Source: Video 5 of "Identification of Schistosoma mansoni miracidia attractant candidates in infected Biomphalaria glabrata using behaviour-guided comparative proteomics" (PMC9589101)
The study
The authors collect water in which Biomphalaria glabrata snails have sat for 2 h (snail-conditioned water, SCW). The snails are either unexposed or 16 h, 1, 2 or 3 weeks past exposure to S. mansoni miracidia, the free-swimming larvae that infect snails. They film how other miracidia swim before and after SCW is added, and compare the proteins in each SCW.

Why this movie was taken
It is the representative movie for SCW from snails 2 weeks after exposure. Miracidia hatched from eggs in infected mouse livers (about 30 per 100 µL water) are on a glass slide under a microscope with a colour camera. They are filmed for 1 min, 2 µL of SCW is added, and they are filmed for 1 min more. Played at 2× speed; no clock is printed, and the exact moment of addition is not given. No fluorescent marker is described. Leftover liver particles may be in view. The paper does not explain the blurred pink-red shape. Scale bar 1 mm.

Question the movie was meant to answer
Does the number of miracidia in view, their speed, their turning or their time in view change after this SCW is added?

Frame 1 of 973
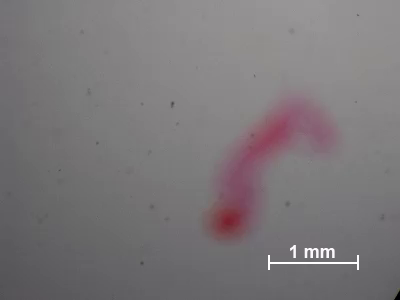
The system is a host search by miracidia, the free-swimming larvae of *S. mansoni*. Each is about 0.15 mm long, covered in plates of ciliated cells whose beating drives it forward, while body-wall muscles help it bend and steer. Sensory endings, concentrated near the front, feed a small central neural mass. The larva does not feed; it swims on stored glycogen and has only hours to find a snail. In other work, miracidia meeting snail-derived molecules change speed and turn more or turn back, which keeps them near the source. By two weeks after exposure, sporocysts growing in the snail have probably altered what it releases, so this test asks whether that water still attracts larvae, holds them or makes them turn.

This opening frame should belong to the minute before the addition, so it samples baseline swimming. No larva can be identified with confidence: most dark specks are only about 0.05 mm across, small for a miracidium and possibly liver debris, and a still cannot show which ones propel themselves. An empty-looking view does not mean an empty drop, since larvae swimming around 2 mm/s could cross this roughly 4.5 mm field in seconds. The blurred curved shape, over 1.5 mm long, is far too large to be a miracidium and is probably an out-of-focus object.

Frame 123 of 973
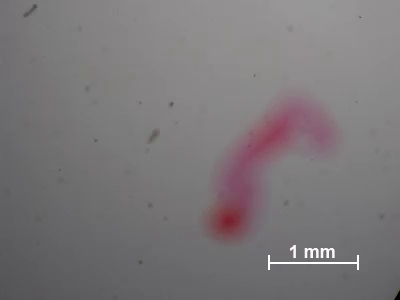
Miracidia are now identifiable, and they search by crossing this part of the drop singly or in pairs, which is what host search should look like before a cue arrives. If the two-minute test fills the movie, this interval covers roughly its first 15 s, so it is probably all baseline. Bodies about 0.2 mm long occupy about 40% of the views, never more than two at once. Most hold a nearly straight line at 2.3 to 2.9 mm/s and leave within about a second, as steady ciliary beating would produce. The softer larva of the present pair is one of these, partway across after entering at the opposite edge.

One larva behaves differently: about 8 s in, it turns again and again and circles within about 1 mm for roughly 2.5 s, slowing to about 1 mm/s at some bends. Untreated larvae therefore already mix straight runs with tight looping, probably by body-wall bending, so looping after SCW will not by itself mean a response.

The small specks hold their places while larvae come and go, which supports debris, and the large blurred object is also unchanged, so it is not a swimmer.

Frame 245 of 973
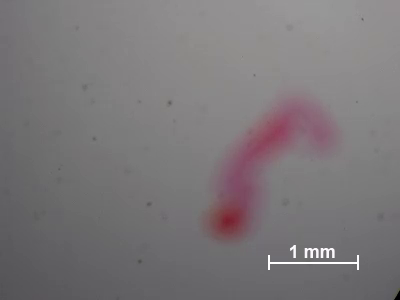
The miracidia are still searching freely through the drop, with no sign of gathering. Across about 15 s, probably still before the addition, separate larvae enter from several edges, most leaving within one to one and a half seconds; about 40% of the views hold a larva and none holds more than two. This is the baseline that SCW would have to exceed in numbers or time in view.

The search again includes turning. About 5 s into the interval one larva bends its course by 60 to 100° several times within about a second and goes back out near where it came in, while another nearby swings by about 70° and continues. These untreated larvae probably redirect themselves by body-wall bending while the cilia keep beating.

Ciliary swimming, not flow, explains the turnover: the specks shift only about 0.02 mm over the whole interval. One larva crosses the blurred object at about 2.4 mm/s without bending or slowing, and stays sharp where it overlaps it. That supports the view that this object lies at another depth, and shows no attraction to it.

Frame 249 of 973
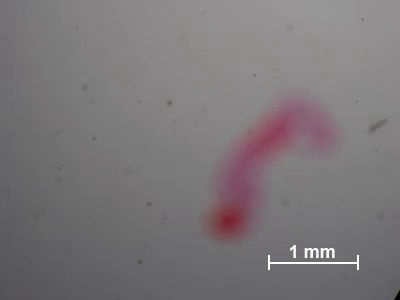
A fast-swimming miracidium has just entered this emptied part of the drop, continuing the brief visits of host search. The larva is absent, then within one or two frames lies near the edge of the view, beyond the bent end of the blurred object, while the debris specks hold their places. If it swam in from outside, its cilia carried it about 0.4 mm in roughly 0.1 to 0.25 s, or about 2 to 4 mm/s, a range that includes ordinary free swimming; rising into focus is the other possibility. Its body looks about 0.25 mm long, probably a 0.15 to 0.2 mm larva stretched by motion during the exposure.

It lies at the same place in the last two frames, which is more likely a repeated camera frame than a pause, so I would not read it as stopping. At roughly 30 s into the test, this is probably still baseline, and one arrival says nothing about attraction.

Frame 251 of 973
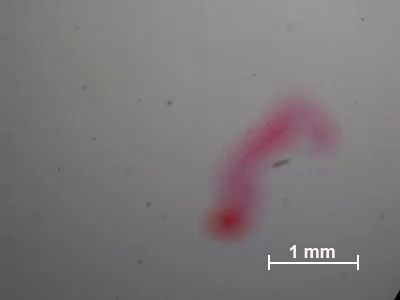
The miracidium that just entered is cruising inward on a nearly straight course. If this is the same larva, as the lone body in each view and its matching axis suggest, it covered about 1.2 mm in two frames while the debris specks stayed put, so cilia drove it rather than flow. Its long axis lies close to the line of travel and swings only about 15°, so this is forward swimming with a slight course change, probably steered by body-wall muscles, not a turn-back.

The implied speed is about 5 mm/s, or nearer 3 mm/s if camera frames repeat unevenly. Even the lower value is brisk for a miracidium, and the timing is too coarse to call it speeding up. This travel supports the earlier view that the larva had not paused, and favours swimming in over rising into focus. Probably still before SCW, it sets a baseline of fast, fairly straight search; nearing the blurred object does not show attraction.

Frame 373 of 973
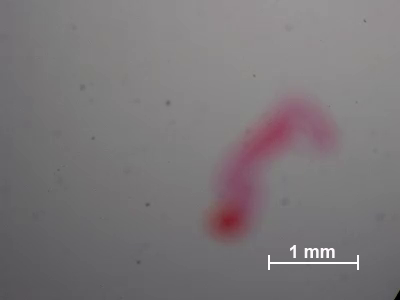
The miracidia are still searching as separate swimmers, and none settles here. The larva that had been cruising inward keeps a nearly straight course at about 4 mm/s, crosses the whole view beyond the blurred object and leaves about a second later. Its heading changes by only a few degrees at a time, so it neither turned back nor slowed, and the blurred object did not hold it.

The later swimmers are mostly newcomers, probably all before SCW. One enters less than a second after the fast larva leaves and weaves across in about 1.5 s; two more overlap in view a couple of seconds after that, one on a gentle curve and the other bending by up to about 70°. A fourth runs almost straight along one margin. These four swim at about 2 to 2.4 mm/s, so the first larva was unusually fast, or the recording was briefly uneven there. The view then stays empty for about 4 s.

Specks shift only about 0.03 mm or less, so ciliary swimming still explains the turnover. Untreated search thus gives clustered arrivals as well as long gaps, and SCW must exceed that before retention is claimed.

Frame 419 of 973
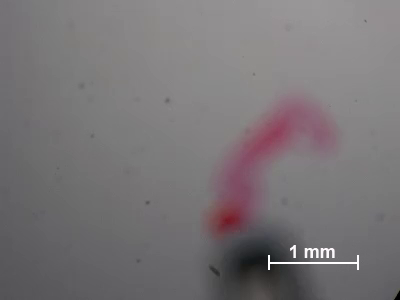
The miracidia are still in untreated search, but the cue is probably about to arrive. The large, dark, pale-centred shape now beside the blurred object is probably the pipette tip bringing SCW. About 50 s into the test, its timing fits the planned addition. The debris specks shift only about 0.02 mm, so no surge of liquid has yet swept this part of the drop, and delivery is not shown.

The view is empty for about four seconds before two larvae appear near the far side, one sharp and one softer. The sharp one runs along the far margin and leaves. The softer one comes into focus as it crosses the view at about 2.1 mm/s, turning by only about 10 to 20° at a time, and about a second later lies next to the tip. It held this course for most of a second before the tip came into view, so its nearness is chance, not attraction. Later notes must separate chemical responses from disturbance by the tip and injected water.

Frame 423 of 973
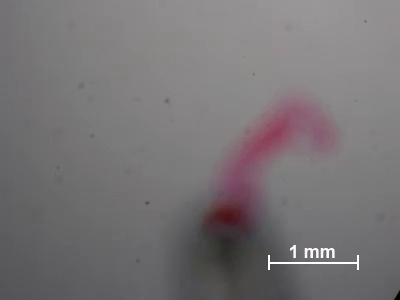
The lone miracidium swims out of view or is lost against the tip, so the pipette's arrival neither holds it nor, as far as can be seen, repels it. The larva lay about 0.3 mm from the edge of the view, with its body axis pointing under the tip and outward. A small dark mark at that edge one frame later could be the same larva moving on at about 3 mm/s, but this is uncertain. By the last frame, about half a second on, no larva is visible. Normal ciliary cruising is enough to explain that, though the tip's dark blur could hide a body.

The tip swings sideways by nearly 1 mm and partly back, as a hand-held pipette would, yet the specks stay within about 0.01 mm of their places. The water here is therefore not being swept along, and SCW has probably not yet been released, or has not reached this plane. The long blurred object also stays put as the tip overlaps it, supporting its lying at another depth.

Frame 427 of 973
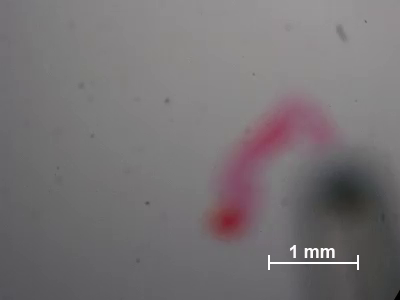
A new miracidium has entered this part of the drop while the pipette tip is still being moved about, so larvae keep passing through as they did before the cue. The soft, elongated body, about 0.2 mm long, is absent at first and within about half a second lies roughly 0.4 mm inside the nearest edge, beyond the bend of the blurred object. Its long axis points roughly inward from that edge, so cilia driving it at 1 mm/s or more would explain the arrival; rising toward focus is also possible. It is more likely a newcomer than the larva lost near the tip, but identity cannot be traced.

It lies over 1 mm from the tip, and a single position shows neither approach nor turning, so this is not attraction. The tip swings about 1.3 mm, yet the debris specks hold their places. No flow reaches this plane, and SCW release is still not shown.

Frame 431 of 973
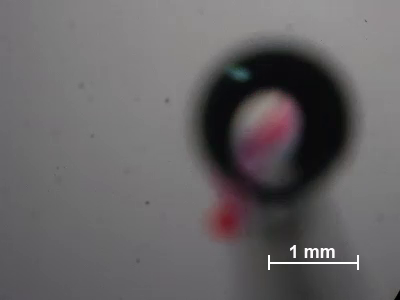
The SCW dose is probably now hanging at the pipette tip, so the miracidia are in their last moments of untreated search. The dark, pale-centred ring grows from about 1 mm to 1.6 mm across within half a second. As a sphere that is roughly 2 µL, matching the planned volume, and the blurred object seen through its bright centre fits a drop acting as a lens. The debris specks still hold their places, so it has probably not merged with the larvae's water.

The larva that had just entered, if it is the same body, moves about 0.5 mm outward in roughly 0.25 s, about 2 mm/s along a straight line and more if it curved, and its long axis swings by about 90°. It therefore turned sharply, probably by body-wall bending while its cilia kept beating, and is gone by the end. Because it was over 1 mm from the drop before visible mixing, this is probably spontaneous turning, like the loops and bends seen earlier in untreated larvae.

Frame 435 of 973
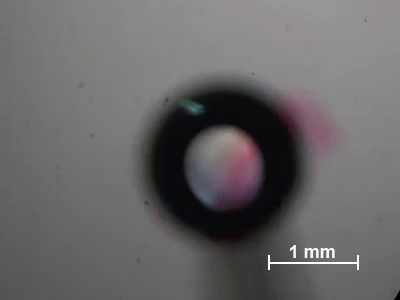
The miracidia have probably still not met the snail cue: the SCW drop is fully formed but appears to hang from the tip, apart from their water. The drop stays about 1.65 mm across after its rapid growth and moves about 0.75 mm with the tip, so the dose is probably fully expelled. The debris specks hold their places within about 0.01 mm, and one comes back into view where the drop had covered it, so no merging or flow is visible in the larvae's plane.

No larva is seen during this half second. That fits the sparse baseline, and the drop's dark rim could also hide one, so it is not repulsion.

If the drop is in air, dissolved snail proteins and peptides cannot reach the larvae's sensory endings until it touches. Diffusion over 1 mm takes many minutes even for small molecules, so early delivery will depend mostly on mixing flow, and any prompt response must be separated from that disturbance.

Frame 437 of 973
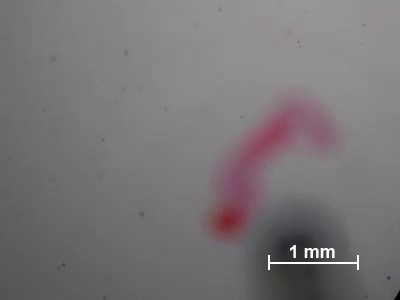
The snail cue has probably just entered the miracidia's water, so the test of their response begins here, about 54 s in. Within one frame, roughly 0.1 s, the hanging SCW drop is gone, leaving only the blurred tip. The debris specks, steady within about 0.01 mm until now, are rearranged, some apparently by tenths of a millimetre. This fits the drop touching and merging by surface tension, and supports its having hung in air. The blurred object stays put throughout, so it is probably not suspended in the water.

Merging flow probably spread snail proteins and peptides as uneven streams far faster than diffusion could. If 2 µL mixed fully into about 100 µL, SCW would be diluted about fifty-fold, but larvae near the entry could meet much more.

No miracidium can be identified, so no response is shown. Flow could displace larvae just as it displaced debris; an early arrival or disappearance need not be chemosensory.

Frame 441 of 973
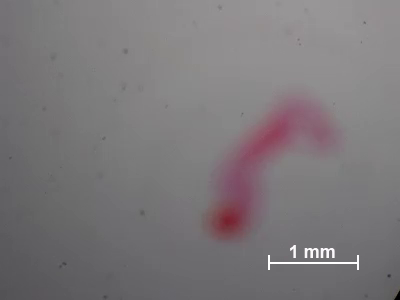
The miracidia's water has settled with the snail cue probably in it, so swimming can soon be read again without the disturbance of delivery. The tip withdraws within about a quarter of a second. Over roughly half a second, the debris specks shift together by only 0.01 to 0.03 mm, mostly as the tip leaves, and then hardly move. In a layer about a millimetre deep, viscosity would stop such flow in a fraction of a second, although specks near the glass could under-report movement above them.

Snail proteins and peptides spread far more slowly: without flow, a protein diffuses only about 10 µm in half a second. SCW therefore probably remains in uneven patches, and miracidia may meet sharp changes in concentration as they swim.

No larva is identifiable, even where the tip had blocked the view. Such gaps also occurred before SCW, so this shows neither repulsion nor a failure to respond. Arrivals from here are less likely to be carried by flow.

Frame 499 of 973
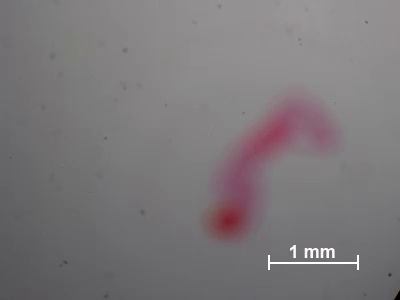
Miracidia are scarce just after the probable cue delivery, so these first seconds show neither gathering nor holding. Over about 7 s one larva appears, roughly 3.5 to 4 s after the SCW drop merged. It enters at the margin near the scale bar, bends to run along the edge and goes back out within less than a second, so it turned out of the view rather than crossing it. Its two measured steps are slow, about 0.7 and 1.5 mm/s, partly because the straight line between sightings cuts across its bend. The debris specks shift at most about 0.03 mm, so cilia rather than delivery flow probably carried it.

Slowing and bending are what a larva meeting snail molecules might show, but untreated larvae also slowed as they turned. Larvae occupy about 10% of these views, against about 40% during untreated search. That might reflect disturbance by the merging drop, or only chance, because gaps of several seconds also occurred before SCW. SCW may still be patchy, and this larva may not have met it, so the result neither shows nor excludes a response.

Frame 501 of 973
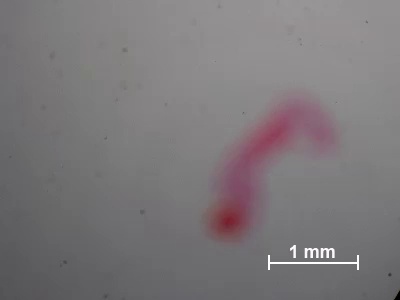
No miracidium is in view over this quarter of a second, about 8 s after the SCW drop probably merged, so the larvae give nothing new to read. The debris specks stay within about 0.01 to 0.02 mm of their places, so the water is nearly still. Any SCW here is probably now spreading by slow diffusion, helped only by weak currents and the larvae's own ciliary stirring.

A larva cruising at 2 to 4 mm/s would cover only 0.5 to 1 mm in this time, so an empty view this brief is expected from sparse, roaming swimmers, as it was before SCW. It shows neither repulsion nor failure to respond. It does mean that no larva has yet been held in this part of the drop. If the cue retains larvae, the evidence should be repeated turns or longer stays once a swimmer enters.

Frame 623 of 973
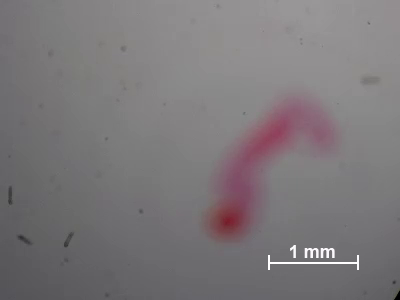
Miracidia are now entering this part of the drop in greater numbers, the first hint that the cue may be changing their search. The view stays empty until about 14 s after SCW probably merged. Then one larva enters beside the scale bar, swings through more than 150° and goes back out within about 1.5 s. About 18 to 20 s after merging, two larvae cross on fairly straight paths and a third, which bends by about 65°, joins them, so three are briefly present, already one more than in any untreated view.

After about 1.5 s with none, three more swim in from one margin within about a quarter second and curve within about 1 mm of each other, at 1.3 to 2.6 mm/s. A fourth, softer larva then enters over 3 mm away. The four now in view are each about 0.2 mm long, and the debris specks shift at most about 0.03 mm, so cilia brought them.

Snail molecules may be making larvae turn or stay near, with the delay reflecting time to meet SCW patches. Against that, two of the larvae crossed straight through, and untreated larvae also turned sharply, so chance arrivals remain possible.

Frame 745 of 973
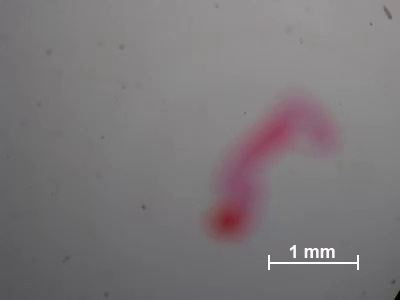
The miracidia that had briefly come together disperse, but one of them stays longer by turning. Two of the three neighbours leave within about half a second. The third swims a wide loop about 1.5 mm across, bending in the same direction through about 300° at a steady 1.3 to 1.7 mm/s, and goes out close to where it came in after just over 3 s in view, the longest visit so far. The soft fourth larva crosses the whole view at about 2.2 mm/s, on a gently curving course, and leaves at the opposite side. From about 26 to 38 s after SCW probably merged, no larva is seen until a lone one appears at the far edge.

The looping larva, slower than most untreated ones, behaves as a miracidium meeting snail molecules might. It is one animal, and an untreated larva also circled for about 2.5 s, so this is a hint only.

The debris specks drift only about 0.05 mm or less in 15 s, so cilia explain these departures. SCW was delivered within this view, yet larvae are not collecting there: chance convergence or a brief, local response both remain possible.

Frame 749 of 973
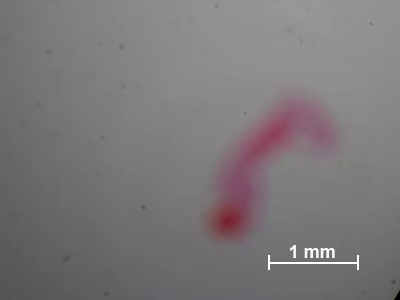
The lone miracidium only clips the margin of this part of the drop, so about 38 s after SCW probably merged, this larva is not held here. Its body, about 0.2 mm long, lay only about 0.15 mm inside the corner of the view, and it is gone within two frames, roughly 0.25 s. It is seen at a single position, so its path could be straight or curved. Clearing the nearest edge along its body axis would need only about 1 mm/s, well within ordinary ciliary swimming. The debris specks stay within about 0.01 mm of their places, so flow did not carry it off. Sinking out of focus is less likely in so short a time.

Coming about 12 s after the looping larva left, this is best read as a separate brief visit. It is not evidence of repulsion, because untreated larvae also crossed the margins of the view this quickly. The larva may also have missed any remaining SCW patches, or turned back just outside the view, which only a prompt re-entry would suggest.

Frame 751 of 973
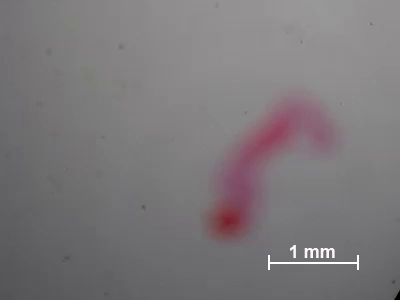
The miracidium that just left does not come back, and no other larva enters over the next quarter second, about 39 s after SCW probably merged. The debris specks stay within about 0.01 to 0.02 mm of their places, so the water remains nearly still.

This weakens, but does not rule out, a turn-back just outside the view. Before the cue, one larva swung its axis by about 90° in roughly 0.25 s, so an immediate reversal at the edge could have brought this one back by now. A wider loop, like the one of about 3 s seen after the group of four, would take longer, and the larva could re-enter elsewhere.

So far its exit looks like ordinary ciliary cruising. An empty view this brief is also common at baseline, so it shows neither repulsion nor loss of a response to SCW.

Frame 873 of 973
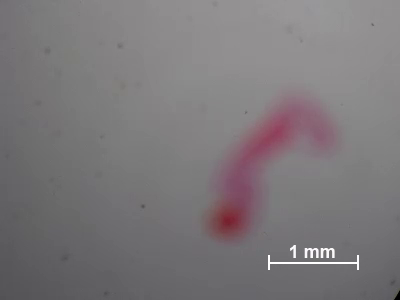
The miracidia become scarcer around 40 to 54 s after SCW probably merged, so this part of the drop shows no delayed gathering. Two brief visitors are seen. About 2.2 s into the interval one larva runs along the margin beyond the bend of the blurred object at about 2.2 mm/s and is gone within about half a second. Near the end another cuts across the opposite corner at about 2 mm/s, bending by less than 30°, and leaves just as quickly. Both are about 0.2 mm long and swim at ordinary cruising speed, so these two show neither slowing nor looping.

Larvae occupy only about 8% of the views, well below the roughly 40% of untreated search. The debris specks drift only about 0.02 mm, so flow is not clearing larvae away. The decline may mean that larvae have spread to other parts of the drop, are collecting elsewhere, or swim at another depth; emptiness alone does not show repulsion. It strengthens the reading that the earlier group was chance or a short-lived response. In still water proteins would diffuse only about 0.1 mm in 54 s, so uneven exposure remains possible.

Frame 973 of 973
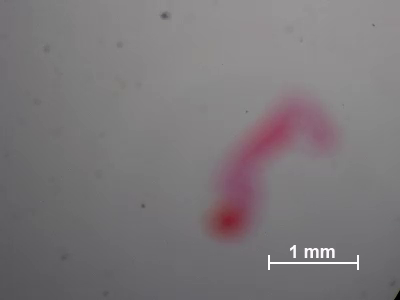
The miracidia are still passing through one at a time as the test ends, about 54 to 66 s after SCW probably merged, so this part of the drop shows no late gathering. After a larva that only clips the margin, a second enters about 59 s after merging and follows a winding path. It slows from about 2.2 to 1 mm/s while swinging through about 200°, then bends back the other way, staying about 1.8 s. This is the most winding path since the loop seen after the group of four, and it could be a response to remaining snail molecules, although an untreated larva circled as tightly.

A third larva enters in the last second and swims along the far margin as a body about 0.25 mm long. By the final frame it has slowed to about 1.2 mm/s and looks only 0.1 to 0.15 mm long. So it changed posture within about a quarter second, either by contracting its body-wall muscles or by tilting toward the viewer as it turned.

Larvae occupy about 30% of these views, near the untreated level, and the specks shift only about 0.02 mm. Numbers show neither lasting attraction nor repulsion. Continued cruising argues against SCW stopping the larvae; a subtle rise in turning needs tracked paths and replicates.

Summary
Miracidia swim by beating cilia, bend and steer with body-wall muscles, and sense their surroundings mainly through anterior sensory endings. If the movie spans the full two minutes, the first 54 s or so sampled untreated search: zero to two larvae per view, mostly crossing straight at about 2 to 3 mm/s within one to one and a half seconds, one at about 4 mm/s (frames 249–257). Some untreated larvae turned sharply, and one circled for about 2.5 s (frames 65–85). The snail-conditioned water (SCW) drop hung from the pipette at about 53–54 s (frame 435) and had probably merged with their water at about 54 s (frame 437), when the debris was rearranged. The water then settled within about half a second, probably leaving snail molecules unevenly spread.

Few larvae came for about 14 s. Then arrivals rose: three were present in frame 595 and four in frame 623. One of that group swam a loop about 1.5 mm across and stayed just over 3 s (frames 619–645); another larva crossed on a gently curving course. None was seen from frame 647 to 743. Afterwards single larvae passed briefly, one on a winding path (frames 919–933). Near-stationary debris indicates that cilia, not flow, drove these movements.

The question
The movie answers this partly. Number: the peak rose from two to four, but only briefly; larvae occupied about 39% of views before SCW and 21% after, so there is no lasting gathering. Time in view: visits were mostly about a second or less both before and after, with the longest rising only from about 2.7 to 3.4 s. Speed: tracked larvae slowed slightly, from a median of about 2.3 to 1.8 mm/s (18 and 12 paths). The plain-water movie also slowed slightly, from about 2.3 to 2.0 mm/s, and frame timing is uncertain, so only a small effect is possible. Turning: paths after SCW were somewhat more curved, but large turns were about as frequent as before.

The contrast with SCW from unexposed snails is clear: in its companion movie many larvae gather soon after the addition and remain to the end, whereas plain water produces no such crowd. Water from these infected snails therefore attracted or held far fewer larvae here. Earlier work with two-week SCW likewise found no significant change in speed or path winding, though it did find more larvae and longer stays (PMC6744689). One field and one drop per condition prevent a firm negative.

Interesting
Arrivals clustered about 14 to 26 s after SCW probably merged, and one larva looped slowly before leaving. Larvae may have met a patch of snail molecules and turned back, then lost it or adapted; chance convergence is the alternative, since an untreated larva also circled. Confidence in a response is low. Tracking larvae through replicate drops with a dye marking the SCW would test whether loops begin at its edge.

Infection may remove an attractant from the snail's water or add something that masks it, given the crowd seen with unexposed-snail SCW. Confidence that the two movies differ is high, but confidence in infection as the cause is moderate, because drops and larval batches may differ. Mixing the two waters would separate loss of attraction from masking.

In the last quarter second a swimming larva changed from about 0.25 mm long to a compact body and slowed. It may have contracted its body-wall muscles, or tilted toward the viewer while turning. Confidence in contraction is low. In other work, larvae in snail mucus repeatedly extend and contract (PMC6358113); filming from two angles, with and without SCW, would separate posture from viewing angle.

